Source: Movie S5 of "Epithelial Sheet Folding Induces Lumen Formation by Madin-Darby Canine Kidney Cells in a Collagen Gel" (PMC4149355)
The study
The authors grow MDCK epithelial sheets on a soft collagen type I gel, pour a second layer of collagen gel over them, and film how the sheets behave. They test what adhesion, cell motility, cell polarity and substrate rigidity contribute, and build a mechanical computer model.

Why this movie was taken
It is one of a set in which sheets were cut with a micromanipulator into letter shapes (L, O, V, E) before the overlay; this one is the "V". No inhibitor or fluorescent marker is mentioned for it. Single greyscale panel, apparently phase contrast (the methods describe a 10x objective, 37°C); there are no colours to read. The paper does not name the smooth grey patches around the V. Filming began immediately after the overlay. The methods give one image every 5 min; 1 s of video is 30 min of real time. No clock or scale bar is visible in the frames supplied.

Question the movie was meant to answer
What does an epithelial sheet cut into a V do after it is covered with collagen gel, and does its starting shape matter?

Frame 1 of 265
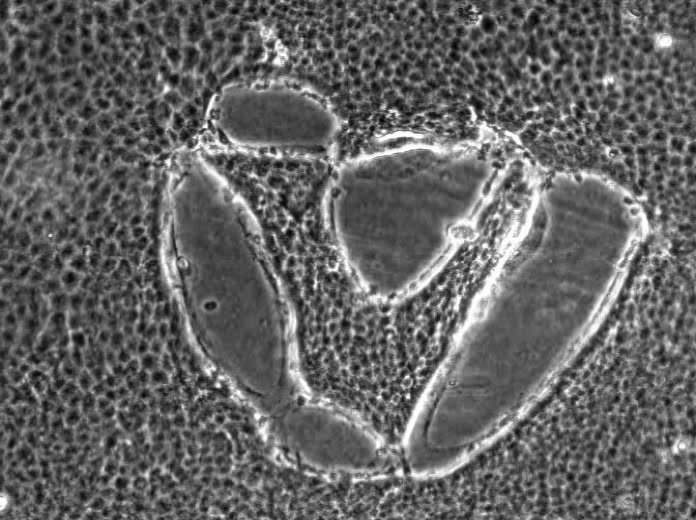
This is a kidney tubule-type epithelium, a single layer of MDCK cells held together by cadherin junctions linked to contractile actomyosin. Normally the basal side grips collagen through integrins while the apical side faces fluid. The new gel puts matrix against that apical side as well, and cutting has given the layer free edges where cells lack neighbours on one side. In earlier work, collagen overlays made MDCK layers reorganise into lumen-containing structures; here the test is whether free edges and starting outline guide such a change.

At this moment the V is still a flat, closely packed sheet: cell outlines form a continuous mosaic in both arms and at their junction, much like the uncut epithelium outside. The smooth, cell-free patches beside and between the arms are probably collagen bared by the cutting. The V is not fully isolated, as cells appear to join it to the surrounding sheet near the tops of the arms, and thin strands remain at its lower tip, so these could act as tethers. Bright rims line its edges and those of the outer sheet, suggesting thickened or slightly retracted margins, although phase halo exaggerates them. The right arm is much narrower than the left, so its two free edges lie closer together.

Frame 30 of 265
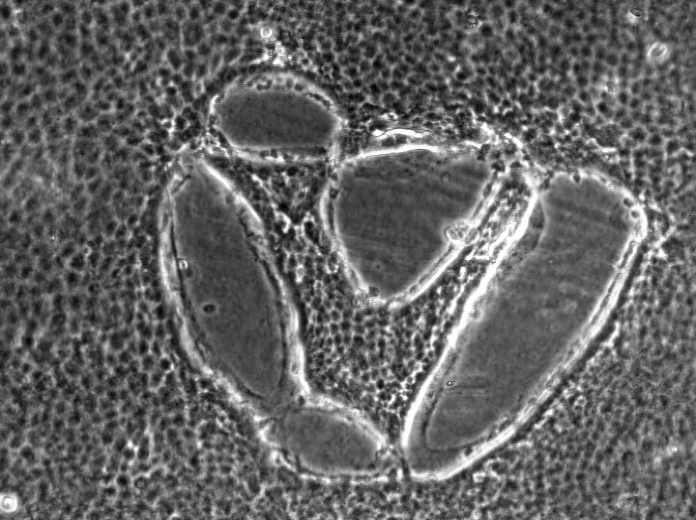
Over roughly an hour (the video repeats images, so a frame is worth about two minutes), the epithelium holds its outline while its cells begin to rearrange within it. The free edges barely move and the bared collagen stays open. In uncovered MDCK wounds, leading cells usually spread into such gaps within hours, so the overlay may be restraining or redirecting that response, but one hour is too early to be sure.

Inside the V, bright, irregular seams appear between cells and become more conspicuous in the narrow right arm, near the lower tip and in part of the left arm; in the right arm they run along its length. The broad region where the arms meet keeps a more regular mosaic. The cells are probably changing height, rounding or partly separating as actomyosin tension shifts and their apical surfaces meet collagen; phase contrast alone cannot distinguish these. The outer sheet also develops rougher, blurrier texture in places, especially around the top gap, so the response is not unique to the V. The tethers at the tip persist, and no clear folding is visible yet.

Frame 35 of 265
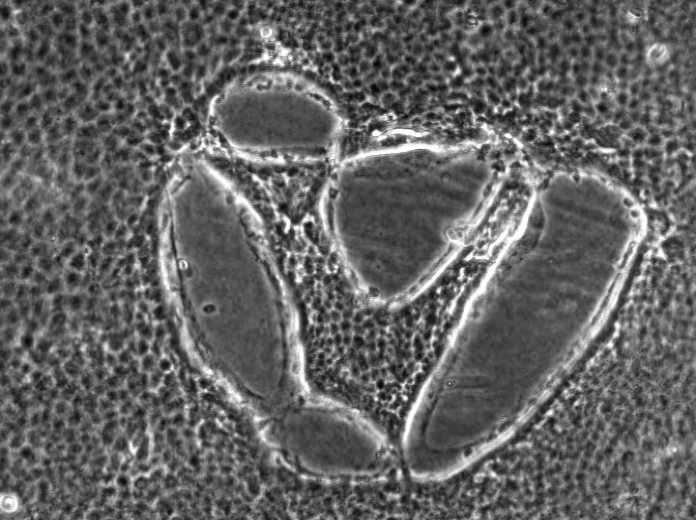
Over these ten minutes or so the epithelium essentially holds still, which is as expected for so short a step: the V keeps its outline, no bared collagen is re-covered, and the strand at the lower tip stays attached. There is no sign of leading-edge crawling, and any contraction is balanced by integrin anchorage to the gel and by the remaining connections to the outer sheet, but the interval is too brief to test either strongly.

The only change is small and local. In the narrow right arm, a dark line becomes clearer beside the bright seam that crosses the arm, and cell outlines next to the lower-left free edge look less distinct, while the broad junction keeps its mosaic. Cells there may be changing height or tilting as tension and apical contact with collagen alter their shape, but a slight focus shift could produce the same blurring. So far neither margin shows the inward displacement that folding would require, so this is at most early remodelling within the layer.

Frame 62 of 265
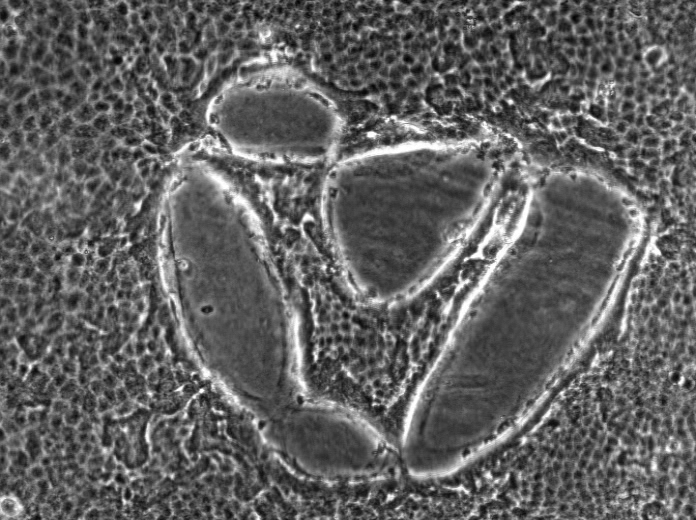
The epithelium is now remodelling across the whole layer, and within the V a strip of altered tissue has begun to spread inward from the cut. Over about an hour, cells along the lower-left margin lose their outlines and become finely mottled; this zone widens to a few cells and ends abruptly against the intact mosaic. A smoother dark strip forms beside the central gap in the same way. In a companion movie of an isolated patch under the same overlay, mottling spreads inward behind a bright front, and a three-dimensional companion shows the margin rolling over onto the sheet. That makes early inward folding the likeliest reading here, though phase contrast cannot show the layers.

In the narrow arm, finer seams give way to a bolder branched one, while the centre of the junction keeps its tight mosaic. In the outer sheet, short bright seams lengthen and join into curving lines several cells long, most clearly beyond the lower left of the V, and line-like seams run just inside the cut outside the right-hand gap. Similar seams far from any cut suggest that free edges are not needed to start this response. The gaps barely change, so neither closure nor whole-V contraction has begun.

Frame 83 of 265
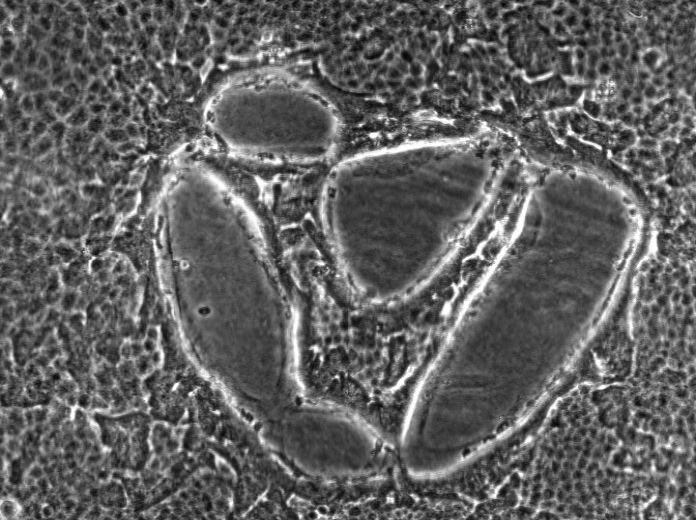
The epithelium is now reorganising into domains separated by continuous borders, as expected if margins are folding over the sheet. Over about forty minutes, a bright border outside the right-hand gap extends along the cut and stands a few cells back from it. A shorter border runs beside the left gap. The strips between these borders and the cuts have lost their clear mosaic, as expected if marginal cells are lifting and turning over their neighbours. Cells crawling over the layer could look similar.

Within the V, the mottled zone at the lower-left margin advances, and a bright seam now forms along its front near the tip. A darker strip widens beside the central gap, and new seams reach into the broad junction, so the intact mosaic shrinks from several sides at once. Beyond the lower left, the earlier branched seam gives way to borders in new positions, which also favours moving tissue boundaries. Mottled patches far from the V show that its outline is not the only trigger. The V's margins and lower tether hold, but the outer sheet beside the left gap slides away from the V by about a quarter of a cell diameter, so residual tension there is probably pulling that side back.

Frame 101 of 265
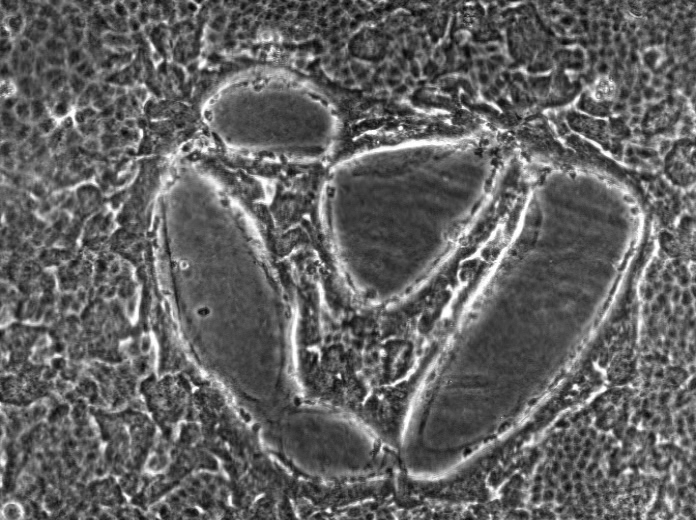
The epithelium keeps folding or layering from several places at once, while the V's own margins stay nearly put. Over about thirty-five minutes, the border outside the right-hand gap shifts a little further from the cut, leaving a wider strip without a clear mosaic behind it and compact cells ahead. This slow, coherent advance supports a margin turning inward over its neighbours, although collective crawling over the layer remains possible. Beside the left gap, progress is patchier: border segments strengthen and shift without yet forming a continuous front.

Within the V, the broad junction now loses much of its regular mosaic, and the seam that fronts the mottled tip lengthens toward the narrow arm. A longer seam also runs down the middle of the left arm, beside the central gap, where fronts from its two margins could be nearing each other. In the outer sheet beyond the upper left, a bright focus appears among intact cells and becomes star-shaped, probably where junctions are separating or cells are contracting together. Free edges may therefore guide the response, but cells can also start it without one. The gaps and lower tether still show no whole-V contraction.

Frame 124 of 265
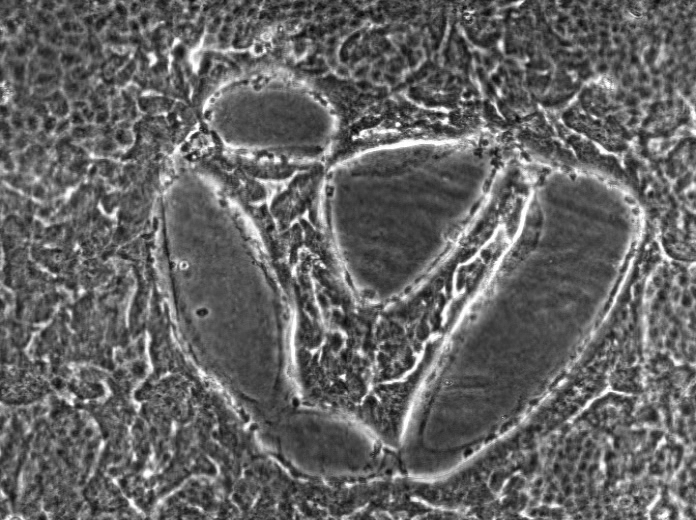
The epithelium is converting more of its flat mosaic into folded or layered tissue, and the V's seams are linking along its arms. Over about forty-five minutes, the seam in the narrow arm becomes a more continuous branched line running down toward the junction, where it nearly meets the seam rising from the tip, and the seam down the left arm lengthens. If opposite margins are turning inward, such lines could mark where their fronts approach each other; in the companion L- and E-shaped sheets, fronts from both sides of each bar do meet near its middle. Cells separating or contracting along shared borders could look similar.

In the outer sheet, the border outside the right-hand gap breaks up: its lower part is reduced to a Y-shaped seam, its upper part still fronts compact cells, and cells beyond the Y lose clear outlines. Beside the left gap, mosaic also gives way to blurred, streaky tissue, probably stretched or overlapping cells. The star-shaped focus noted earlier disappears within about half an hour, so it was transient and is weak evidence for edge-independent folding. The V's margins and lower tether hold, so remodelling continues without the gaps closing or the V contracting.

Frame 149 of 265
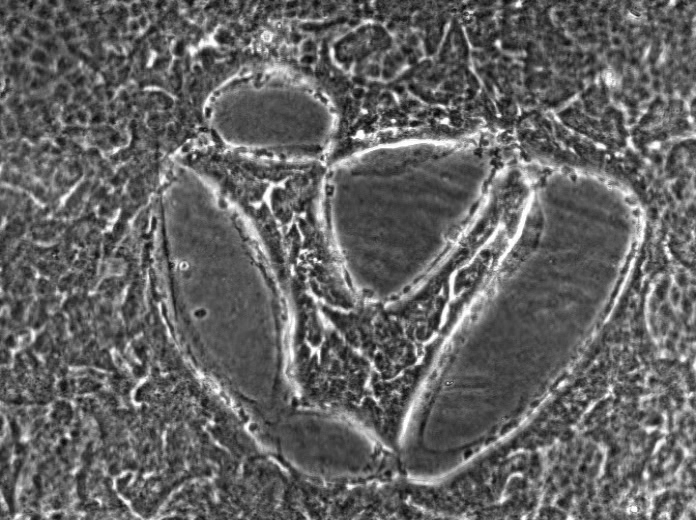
The epithelium's internal borders link up and move over about fifty minutes, consistent with folded or layered tissue advancing over the remaining mosaic. In the narrow arm, the branched seam resolves into longer lines running parallel to the cut edges, as expected if both margins are turning inward, though open intercellular clefts could look similar. The left-arm seam reaches into the broad junction and joins the seams near the tip, so the V now carries a network that roughly follows its own two arms; on average its seams lie further from the margins than in the first hours. A cluster of bright granules in the left arm may be rounded or dying cells.

In the outer sheet near the top, a mottled patch that has been growing inside intact mosaic gains a bright border, which also takes in a few still-outlined cells. Its origin away from the cut edge suggests that layering or buckling can start within the sheet. Beside the left gap, fine straight strands and a small smooth patch emerge, suggesting stretched cells under tension and perhaps a local opening. Outside the right gap, the Y-shaped seam shortens, while the border above it bends into an arc around the remaining compact cells. The V's outline and lower tether hold, so tissue is being redistributed without the whole V contracting.

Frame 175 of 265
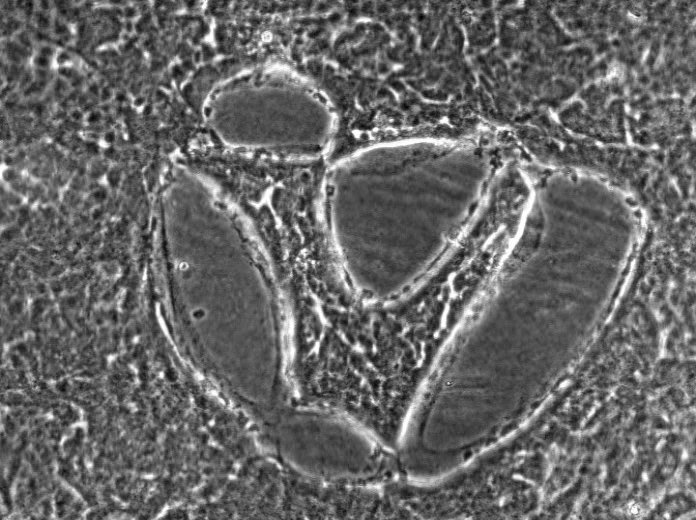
Much of the epithelium now appears to be losing its internal borders as folding or layering spreads, although the V's cut margins still hold. Over about fifty minutes, the long seam in the narrow arm breaks into shorter pieces and its upper part narrows. In the broad junction, the network also thins into fine fragments. Advancing fronts may be meeting and closing the space between them, or open clefts may simply be resealing through cadherin junctions. The star-shaped seam high in the left arm persists, so the V is not changing uniformly.

In the outer sheet, the rimmed patch near the top loses its continuous border, and mottled texture replaces more mosaic, consistent with overlapping cell layers. Near the top gap, a small ring forms around a dark centre and then collapses, perhaps a brief opening or a cell rounding up. Beside the left gap, the strands and smooth patch fade, weakening my suggestion of sustained tension and a local opening there. The V still shows no overall contraction.

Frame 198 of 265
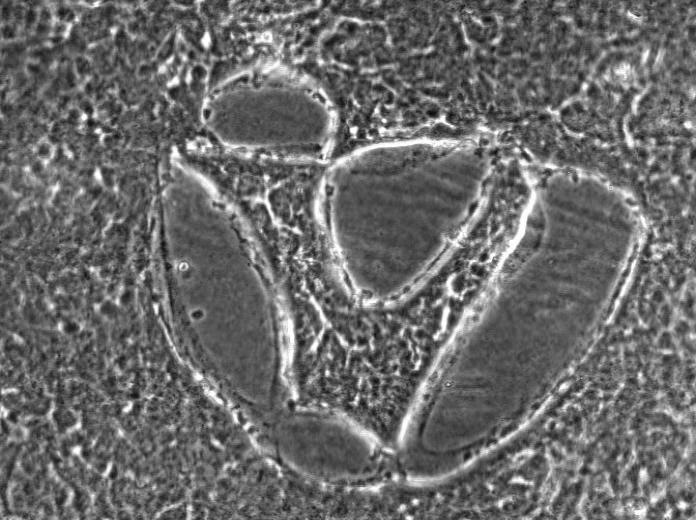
The epithelium is still exchanging its internal borders rather than simply losing them, and the V remains anchored at its margins. Over about forty-five minutes, the upper seam in the narrow arm fades while the seam lower down shortens and curls into a small loop. This fits fronts meeting or a cleft resealing, with a pocket perhaps left between them; a loop alone does not establish a lumen. High in the left arm, the thick star-shaped seam thins into a branched line. In the broad junction, fragments join into a clearer forked seam, so my earlier picture of spreading border loss there was premature.

In the outer sheet, bright, rounded profiles gather beside the top gap, probably rounding cells or openings between them, and a curved border lengthens beyond the upper right. Beside the left gap, the edge-parallel bright seam shrinks and the nearby texture stays blurred, consistent with overlapping cells. The nearly unchanged gaps and lower tether suggest that anchorage still balances any contraction.

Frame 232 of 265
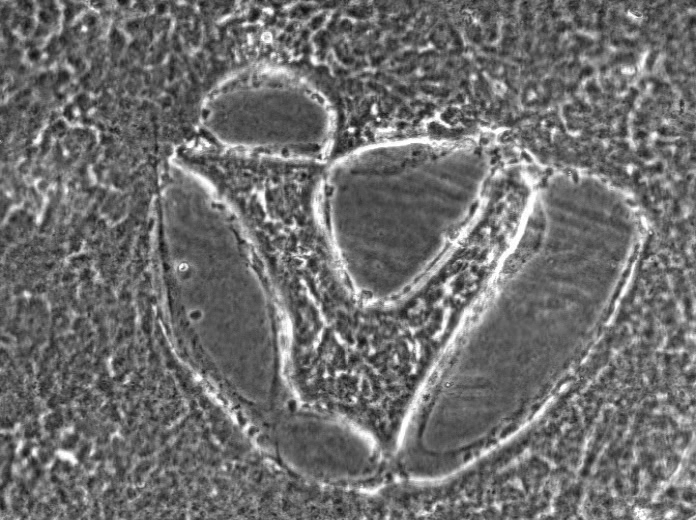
The epithelium keeps opening and closing small spaces within its thickness while the V's margins stay largely anchored, now nearly eight hours into the film. Over a little more than an hour, the bright rounded profiles beside the top gap fade. Beside the left gap, a dark, round profile with a bright rim, about one cell across, appears early, lasts about forty minutes, then collapses into a short irregular seam that fades. It could be a cell rounding up to divide or be lost, or a fluid-filled pocket between cells that bursts or reseals; its short life argues against a stable lumen. Nearby, separate bright spots join into a branched seam, and oblique streaks strengthen, probably elongated or overlapping cells under tension.

Within the V, the loop in the narrow arm opens out and disappears, the branched line high in the left arm shrinks to a patch, and the right limb of the forked seam weakens while its left limb persists, consistent with some clefts closing. At the lower tip, the bright strand beside the tether is lost and the tip looks rounder, though a thinner tether still reaches the outer sheet. The curved border beyond the upper right also weakens. Neither gap closure nor whole-V contraction follows.

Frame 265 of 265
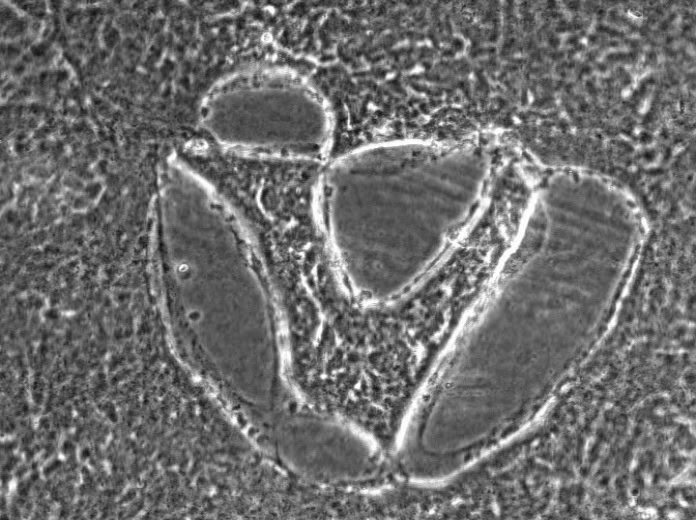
The epithelium is still remodelling about nine hours in, but some boundaries within the V are now consolidating. Over this last hour or so, fragments high in the left arm join gradually into a smooth arc, and the seam below it becomes a thicker, more continuous line running along the arm. Cells there may be lining up along a crease or cleft, with actomyosin tension smoothing the border. Near the narrow arm's base, the elongated seam shrinks to a compact patch, consistent with resealing.

In the outer sheet, the branched seam above the central gap breaks up during the first half, a thin line lengthens beside the top gap, and streaks outside the right gap fade.

The V's outline persists with a thinned lower tether, and fine mottling has replaced nearly all of its mosaic. Beside the left gap, the outer sheet's margin now lies about one cell diameter further from the V than at the start, so that sheet has pulled back rather than closing in. The V's shape may orient some seams, but similar ones arise outside it. Inward-turning fronts remain the best explanation but are unproven: the doubled rims were already present at the start, so they are not evidence of folding, and no lumen can be recognised in this view.

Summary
MDCK cells form a polarised monolayer: cadherin junctions and actomyosin hold cells together, and integrins anchor them basally to collagen. The overlay adds matrix against the apical side, and cutting creates free edges. Times here assume about two minutes per frame, because the video repeats images. At 0 h (frame 1) the V was a flat mosaic, still tethered to the outer sheet. Through about 1 h the margins stayed still while faint seams appeared. By 2 h (frame 62) a mottled strip was spreading inward from the V's lower-left margin, and seams had lengthened in the V and the outer sheet. Between about 2.7 and 4 h borders moved away from some cuts, leaving strips without clear mosaic, and a branched seam ran along the narrow arm (frame 124). At about 5 h (frame 149) seams formed a network along both arms. By about 6 h (frame 175) mottled texture had replaced most mosaic and the network had fragmented. At about 9 h (frame 265) the V still had its outline. The sequence best fits margins folding inward over the sheet, fronts meeting, and a layered tissue resulting. Cell crawling or height changes remain possible, and no lumen could be recognised.

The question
This movie answers the question partly. The covered V neither spreads over the bared collagen nor contracts into a compact mass; it keeps its outline while remodelling within it (frames 1 and 265). Mottled strips and moving borders beside cuts (frames 62 to 101), lengthwise seams (frames 124 to 149) and later mottling (frame 175) support inward folding, but phase contrast cannot show which cells lie above others. Companion movies strengthen this: in an isolated patch one bright front closes inward, in the L and E fronts meet near the middle of each bar and leave mottled tissue in the original outline, and in three dimensions the margin curls over the sheet. Those companions are captioned as lumen formation, so a flat cleft between layers may exist here too. Starting shape appears to set the final outline and where fronts meet. However, the V's fronts are less regular than those in the L and E, seams and one growing patch also arise away from cuts, and the tethers may help preserve the V.

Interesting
1. The narrow arm has a bold seam by frame 62 and a continuous one by frame 124, which has broken up by frames 175 to 198, whereas a seam in the wider left arm persists to the end. Two fronts may meet sooner where edges are close. Confidence is moderate. Test it with strips of graded width, confocal stacks, and gp135 and laminin staining to locate apical and basal surfaces.

2. The outer sheet pulls back from the V: its margin beside the left gap moves about one cell diameter, and cells further out drift one to two diameters the same way. Debris in that gap follows by about half a cell while another speck stays fixed, so this is not stage drift and the gel may be deforming. In other epithelia, cutting releases tension and sheets retract over many cells (PMC3167843). Confidence in the shift is high, and in its cause low. Test with beads in the gel, myosin inhibition and laser cutting of tethers.

3. A round, bright-rimmed profile about one cell across lasted about forty minutes beside the left gap between frames 204 and 227, then collapsed. It may have been a dividing or dying cell, or a fluid pocket trapped during layering. Confidence is low. Test with a fluid tracer, a membrane and chromatin marker and a caspase reporter.

